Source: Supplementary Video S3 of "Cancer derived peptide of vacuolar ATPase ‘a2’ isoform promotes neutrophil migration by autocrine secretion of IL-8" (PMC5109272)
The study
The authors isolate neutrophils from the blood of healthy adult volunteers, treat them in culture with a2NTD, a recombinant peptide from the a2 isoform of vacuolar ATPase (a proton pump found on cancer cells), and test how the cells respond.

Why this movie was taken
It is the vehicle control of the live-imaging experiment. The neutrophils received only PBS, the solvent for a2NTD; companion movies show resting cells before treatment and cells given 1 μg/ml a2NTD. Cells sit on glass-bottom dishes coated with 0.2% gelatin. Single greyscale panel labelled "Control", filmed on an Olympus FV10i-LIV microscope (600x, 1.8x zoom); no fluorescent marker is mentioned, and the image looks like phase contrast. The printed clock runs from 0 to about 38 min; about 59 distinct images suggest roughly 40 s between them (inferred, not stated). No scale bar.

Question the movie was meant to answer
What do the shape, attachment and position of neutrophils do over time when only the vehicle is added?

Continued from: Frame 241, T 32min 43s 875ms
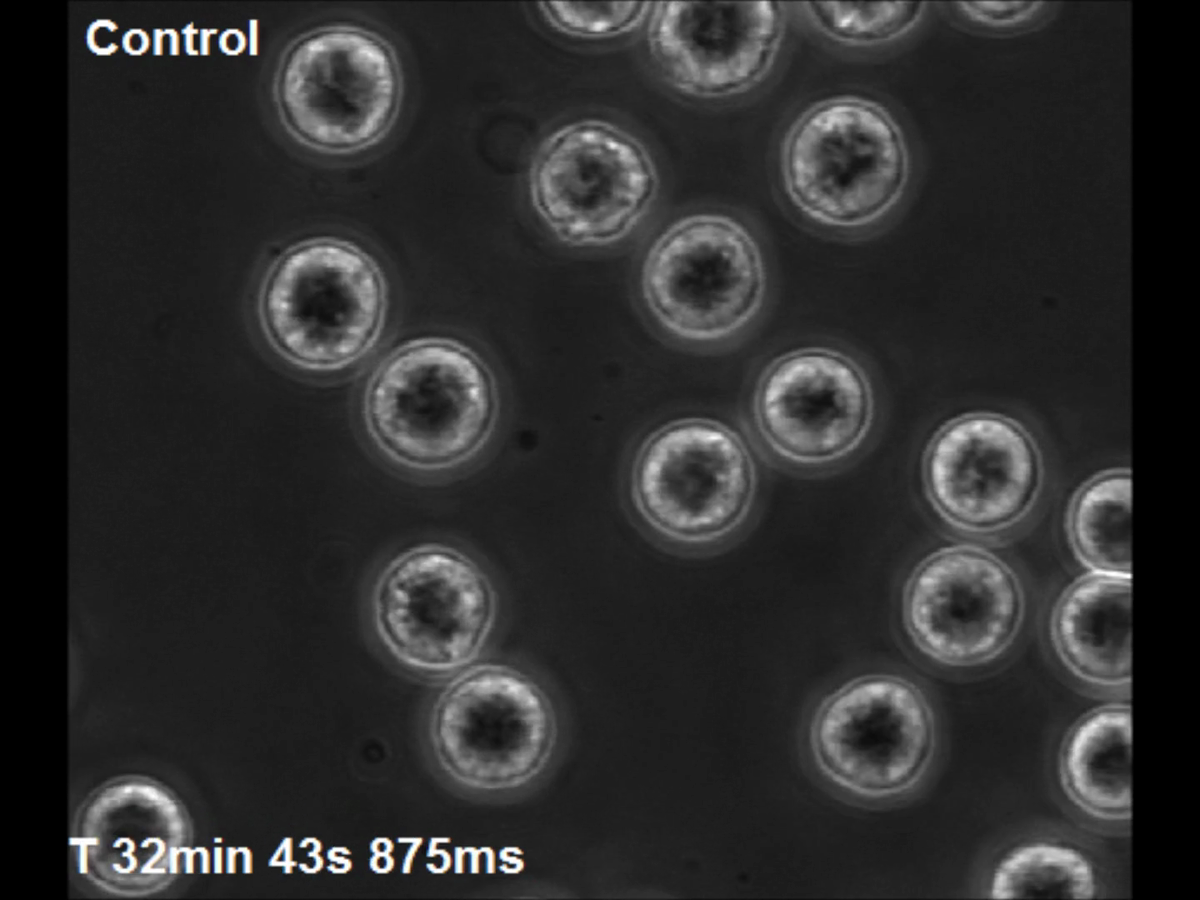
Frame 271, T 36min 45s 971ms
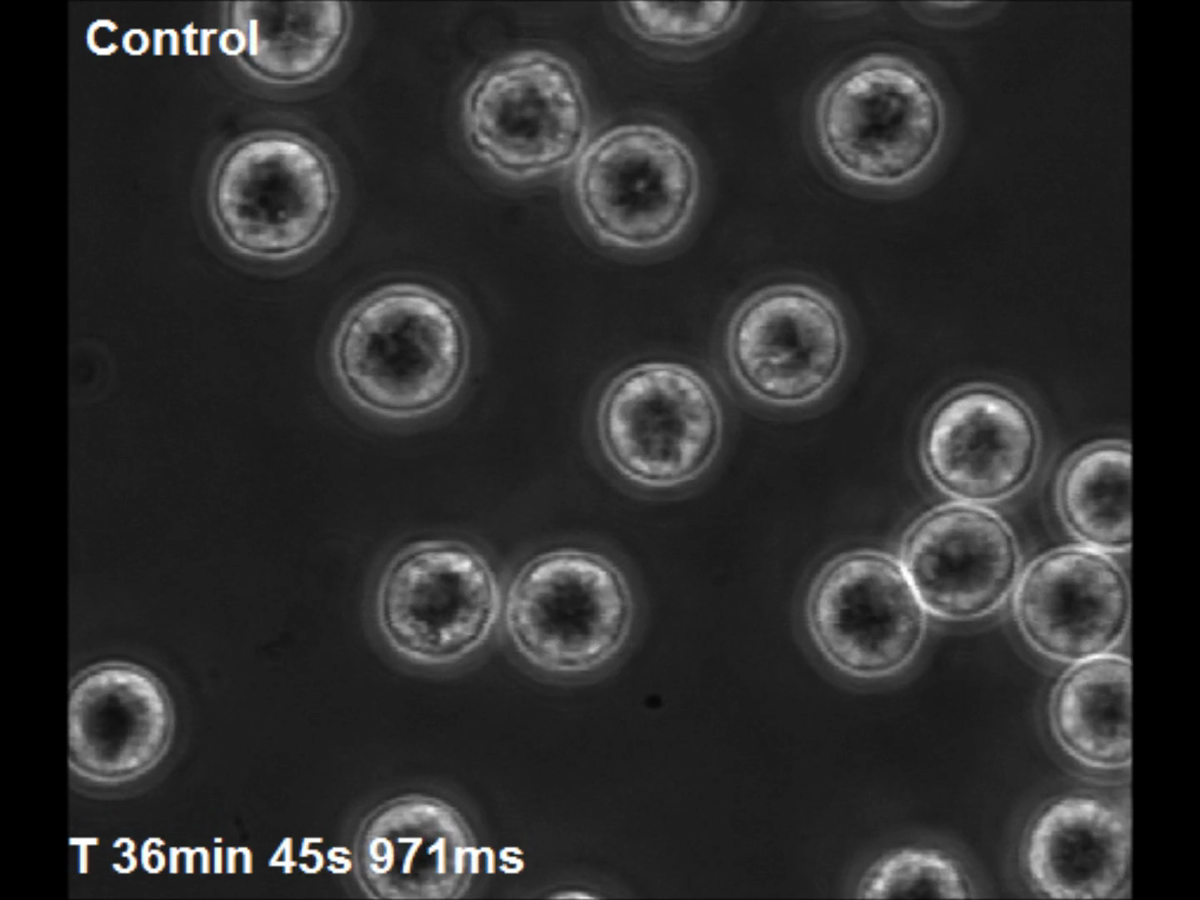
The neutrophils remain round and unpolarised at nearly 37 min, while the lower-right cells gather into a linked group of six. The free cell below the former chain closes on its middle member, then swings to its side. Their centres are now closer than one cell width, with a bright, straight border: either the soft cortices press together or one cell slightly overlaps the other at a different height. Weak adhesion could help hold the group, although earlier clusters dissolved within minutes.

Other contacts slide or open. In the lower-left pair, one neutrophil pivots around a nearly stationary partner, while the upper-left pair parts by about 35 min. Every cell in view ends the interval displaced the same way, on average by half a diameter, so a slow drift of the medium or stage is acting on the whole field.

The scalloped cell keeps its uneven margin as a neighbour drifts into contact in the last 80 s. By 34 min its pale companion is a closed ring that has shifted around the cell, and it is still there, fainter, at nearly 37 min. Such persistence makes an attached vesicle or red-cell ghost likelier than an ordinary bleb.

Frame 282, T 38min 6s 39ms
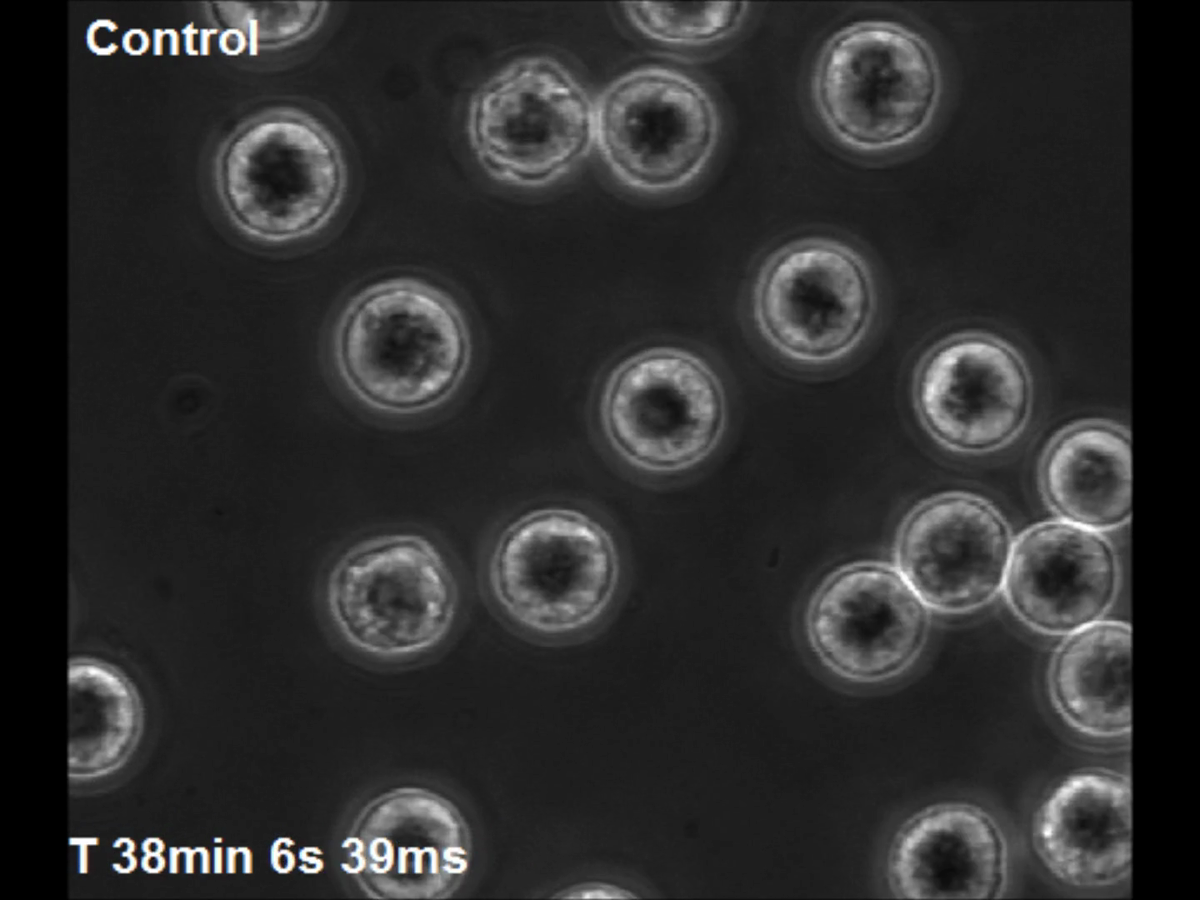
The neutrophils end the control as rounded, unpolarised cells: after 38 min in PBS, none in view has spread, formed a leading edge or crawled persistently. Contacts remain temporary. The top member of the lower-right six leaves, while the other five stay linked, and the middle pair draws closer with a brighter border, probably as soft cortices press together. The lower-left pair separates with no visible tether.

The left cell of that pair is the mottled lower-row neutrophil seen earlier. Its upper margin is now clearly angular and coarse mottling again replaces its dark centre, as happened around 9 to 12 min, so this is a recurrence rather than a new state. Cortical ruffling or rotation of an uneven cell could do this; it has not widened. The scalloped cell stays nearly in place as its partner pivots around it, its margin becomes more folded, and its faint ring is still attached.

Vehicle and handling therefore produced mixing, loose clustering and a few irregular cortices, but no visible spreading response. Apart from a slow drift shared by all, each cell moves independently and keeps no memory of direction from one 80 s step to the next, as expected of spheres jostled by thermal motion rather than crawling cells.

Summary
Circulating neutrophils keep a round shape because a contractile actin–myosin cortex holds a folded membrane under even tension. In other work, activation through chemoattractants or β2 integrins breaks that symmetry: the cell grips, flattens, extends a lamellipodium and crawls. Here, in PBS on gelatin, that switch is not visibly thrown. At 0 min all the neutrophils are nearly circular and smooth-edged, and at 38 min they remain round and unspread. Meanwhile all share a slow drift, averaging about an eighth of a diameter per 80 s, and each adds its own random step of about a quarter of a diameter, independent of its neighbours and of its previous step. Contacts form, slide and break: a five-cell upper cluster holds together at 12 min but splits by 13.5 min, and a lower-right group of six gathers by 37 min, then loses a member. A few cells change locally. One near the lower right is oval at 17.5 min, irregular until 27 min and smooth again by 29 min. The central mottled cell becomes angular around 20 min, scalloped by 26 min and visibly folded at 38 min.

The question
With vehicle alone, neutrophils stay rounded, show no visible spreading or polarity, and keep changing position and partners. The movie answers the shape question clearly for the cells in view: the 0, 9.5, 17.5, 26 and 38 min frames all show compact cells without lamellipodia, although a few develop uneven margins. Position changes passively. The random steps lack the directional memory of crawling, and thermal motion of a free sphere about 10 µm across (the size of resting neutrophils in PMC5470826) near a surface predicts steps of this size. The shared drift belongs to the medium or stage. Untreated cells in the companion movie jitter by the same amount. Attachment is answered partly: such free motion argues against firm, lasting adhesion in any tracked cell, but the cell–gelatin interface is not visible and no detachment force was applied. Cells also enter and leave the field, and one field from one control cannot show donor variation or what a2NTD does.

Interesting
First, the mottled neutrophil develops a scalloped, then folded margin (26 and 38 min). Its outline changes around 27–29 min while its interior keeps nearly the same orientation, so turning is an unlikely cause there. This could be low-level cortical ruffling, priming or early stress; I have fairly high confidence in the shape change but low confidence in its cause. In contrast, the irregular lower-right cell recovers. Live F-actin imaging with annexin V and a viability dye would help separate these.

Second, neighbours pivot while touching, and some share short, straight borders (lower-right group, 38 min). Touching cells do not move together more than separate ones, and contacts last little or no longer than chance collisions of jostled spheres would, so adhesion is not needed, although a weak, slippery bond between soft cortices is possible. Blocking β2 integrins or L-selectin–PSGL-1 binding, with contact lifetimes measured at shorter intervals, would test it.

Third, a faint, granule-free ring about half a cell wide appears beside the mottled cell by 22 min and stays attached, changing shape and position around it, to 38 min. Lasting over 16 min, it is more likely a red-cell ghost or vesicle than an ordinary bleb; confidence in its identity is low. Glycophorin A and membrane labelling with z-stacks would identify it.

